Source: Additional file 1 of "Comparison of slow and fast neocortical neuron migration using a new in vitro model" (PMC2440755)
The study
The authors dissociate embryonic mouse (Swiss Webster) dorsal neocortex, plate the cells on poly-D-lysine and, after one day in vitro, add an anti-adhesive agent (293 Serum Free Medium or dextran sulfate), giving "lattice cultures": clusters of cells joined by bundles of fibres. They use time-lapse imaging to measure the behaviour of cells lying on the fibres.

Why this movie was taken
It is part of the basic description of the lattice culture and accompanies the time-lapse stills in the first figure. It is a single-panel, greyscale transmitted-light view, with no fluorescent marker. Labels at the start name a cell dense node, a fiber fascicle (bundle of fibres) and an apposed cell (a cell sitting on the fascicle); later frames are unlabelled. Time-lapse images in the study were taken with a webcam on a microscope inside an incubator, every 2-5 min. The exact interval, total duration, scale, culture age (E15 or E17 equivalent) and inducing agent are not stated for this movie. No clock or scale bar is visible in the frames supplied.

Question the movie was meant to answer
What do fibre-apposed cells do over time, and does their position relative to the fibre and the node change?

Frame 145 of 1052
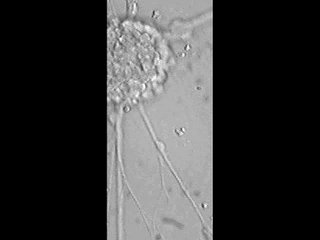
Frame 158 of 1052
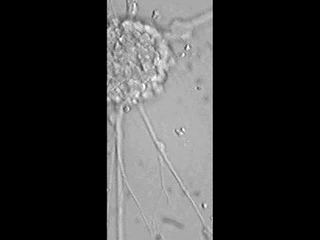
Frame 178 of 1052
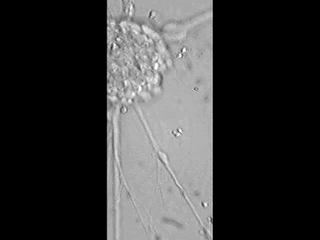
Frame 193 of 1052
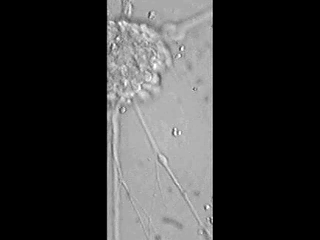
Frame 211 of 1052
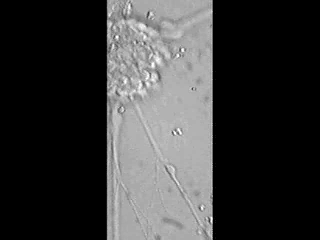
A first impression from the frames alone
Two refractile bodies inside the node drift apart, so the node may shear internally instead of sliding as one unit. In the close-ups the two bodies begin less than about one soma length apart. They separate progressively, at least doubling their spacing by the last image (307-311), and the same trend appears in the replay (333-496). The upper body shifts in the direction the node creeps, together with a nearby dark/bright pair. The lower body hardly moves that way. This qualifies my notes, which described the node as moving as a unit. Either one body migrates or is displaced inside the mound, or the upper layer flows over a more anchored part. A stationary body lying under the node on the substrate would give the same picture. Cell flow inside a node would mean that node-to-cell distance depends on which part of the node is used as reference.

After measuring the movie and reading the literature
One body fails to move with its node
Two bright specks inside one clump of cultured mouse cortical cells really do move apart, but one is carried along at about its neighbourhood's pace while the other, a single unidentified object, stays behind, so the pair does not show that the clump shears internally.

Not testable here: the identity and depth of the lower body, and repetition (one pair, one node, one movie). The separation itself is real. The movie contains only 14 distinct images, looped from frame 315, so the replay adds nothing. The centres of the two bodies part in 13 of 13 steps, from 6.4 to 16.9 pixels. Drift, shared by four debris features within half a pixel, was removed.

Relative to the dish, the upper body moves 6.5-8.3 pixels toward the top, close to the median of node texture, 8.5 (138 of 416 seeds trackable). The lower body is the exception: within about a pixel of its start for the first half, then 3-4 pixels right and down, against the node.

Shear would need a region to lag, or a velocity gradient that parts the pair. I ran that test with windows that do not overlap within each grid, leaving out the surroundings of the lower body. None of 52 tracks in the first half and none of 56 in the second moved like it (grids overlap, at most 18 independent windows per half). Slow motion is concentrated within about nine pixels of it. The same test weakens the opposite claim, that the node moves as one rigid unit. In the second half the node's lower part rises faster than its upper part in all four grids, significant in three: mild compaction. This gradient would push the two bodies together. It predicts about equal motion at both sites, fits the upper body (predicted -2.4 to -3.8, seen -2.9) and misses the lower (predicted -2.8 to -4.2, seen +1.9). Also against uniformity, the upper body is slower than most of the node late on (4 of 56 tracks as slow), some first-half tracks at the far margin hardly move, and the left strip is somewhat slower.

A rigidly fixed speck fits poorly, because the lower body moves late. Loose debris or a dead cell fits better, though free debris here shows less net shift. A living cell moving alone is possible. A change of shape and one weak match (0.47) leave some chance of a swap. Two thirds of seeds failed tracking and the node is cropped, so a hidden layer is not excluded.

All six figures of the source were opened; only Fig. 1E shows this field, and only the node's lower rim. The nearest opened work treats clusters pulled by neurite tension as moving bodies or describes contraction and sorting over days. What remains is one unidentified speck that does not follow its node: a minor observation, useful mainly as a warning against using it as a landmark.

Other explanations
1) Internal shear or layered flow explains the pair: about 12%. FOR: the node is measurably non-rigid; tracks in the left strip are slower (median -6.9 against -8.6 to -9.0), though that strip contains the lower body; the halo reaches about 9 px, so a patch of about one soma cannot be told from a single body. AGAINST: gradient has the wrong sign to part the pair; 0 of 108 tracks in the two halves match the lower body; one travelling correlation peak, none left at zero shift. A deep or untrackable layer is not excluded.
2) Strictly fixed body on the dish: about 15%. FOR: stays within about 1 px for the first half. AGAINST: then shifts 3-4 px while the 4 fixed debris features agree within 0.5 px. Loosely attached debris fits better, but only partly: the free triplet rotates and wanders 2-3 px and one debris-pair member about 2-3 px, less than the 4-5 px net shift here.
3) Stage drift or crop: excluded; both bodies share the field and drift was measured.
4) Identity swap of the lower body at u7-u11: about 10%. FOR: shape change and correlation of 0.47. AGAINST: continuous position; separation already 6.4 to 10.4 px by u6.
5) Focus or shading change: inferred to add 1-2 px at most, not 10; not measured.

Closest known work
Nearest opened: PMC3904852 (passages): neurite tension pulls neurons and clusters, which its model moves as single bodies once net force exceeds adhesion. Same: translation of a neural cluster. Different: locust neurons, days. PMC8129100 (passages): neuron-astrocyte aggregates contract and sort over days; says that to the authors' knowledge no earlier reports existed of aggregation and collective migration of neurons and astrocytes in 3D. Same: rearrangement and contraction in neural aggregates, like the mild compaction here. Different: rat/human 3D cultures, days, mostly fixed tissue and a model. PMC6783273 (passages): activity-dependent migration and clustering in rat cortical cultures; no intra-cluster displacement in passages read. PMC2440755 (source, opened): silent on node motion. Left as new: only one unidentified object that is not carried with its node over about an hour.

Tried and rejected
Replay as replication: rejected, looped copies. Mid triplet and low debris could not be template-tracked. Featureless background as a zero-motion control failed: it picked up camera-fixed dirt and the migrating cell, median (+4.1, +0.7), so the only zero control is the 4 debris features. Overlapping tracks first suggested a slow zone; distance binning showed a halo. 'Node moves as one unit' was tested with non-overlapping windows and linear fits and had to be weakened: second-half compaction is present. First-half slow tracks at the node margin (x 154-164, y 44-66; 2-6% of far tracks) are real exceptions to uniform motion, 30-45 px from the lower body. The automatic node-edge measure was confused by the fascicle at x=150 and is not used.

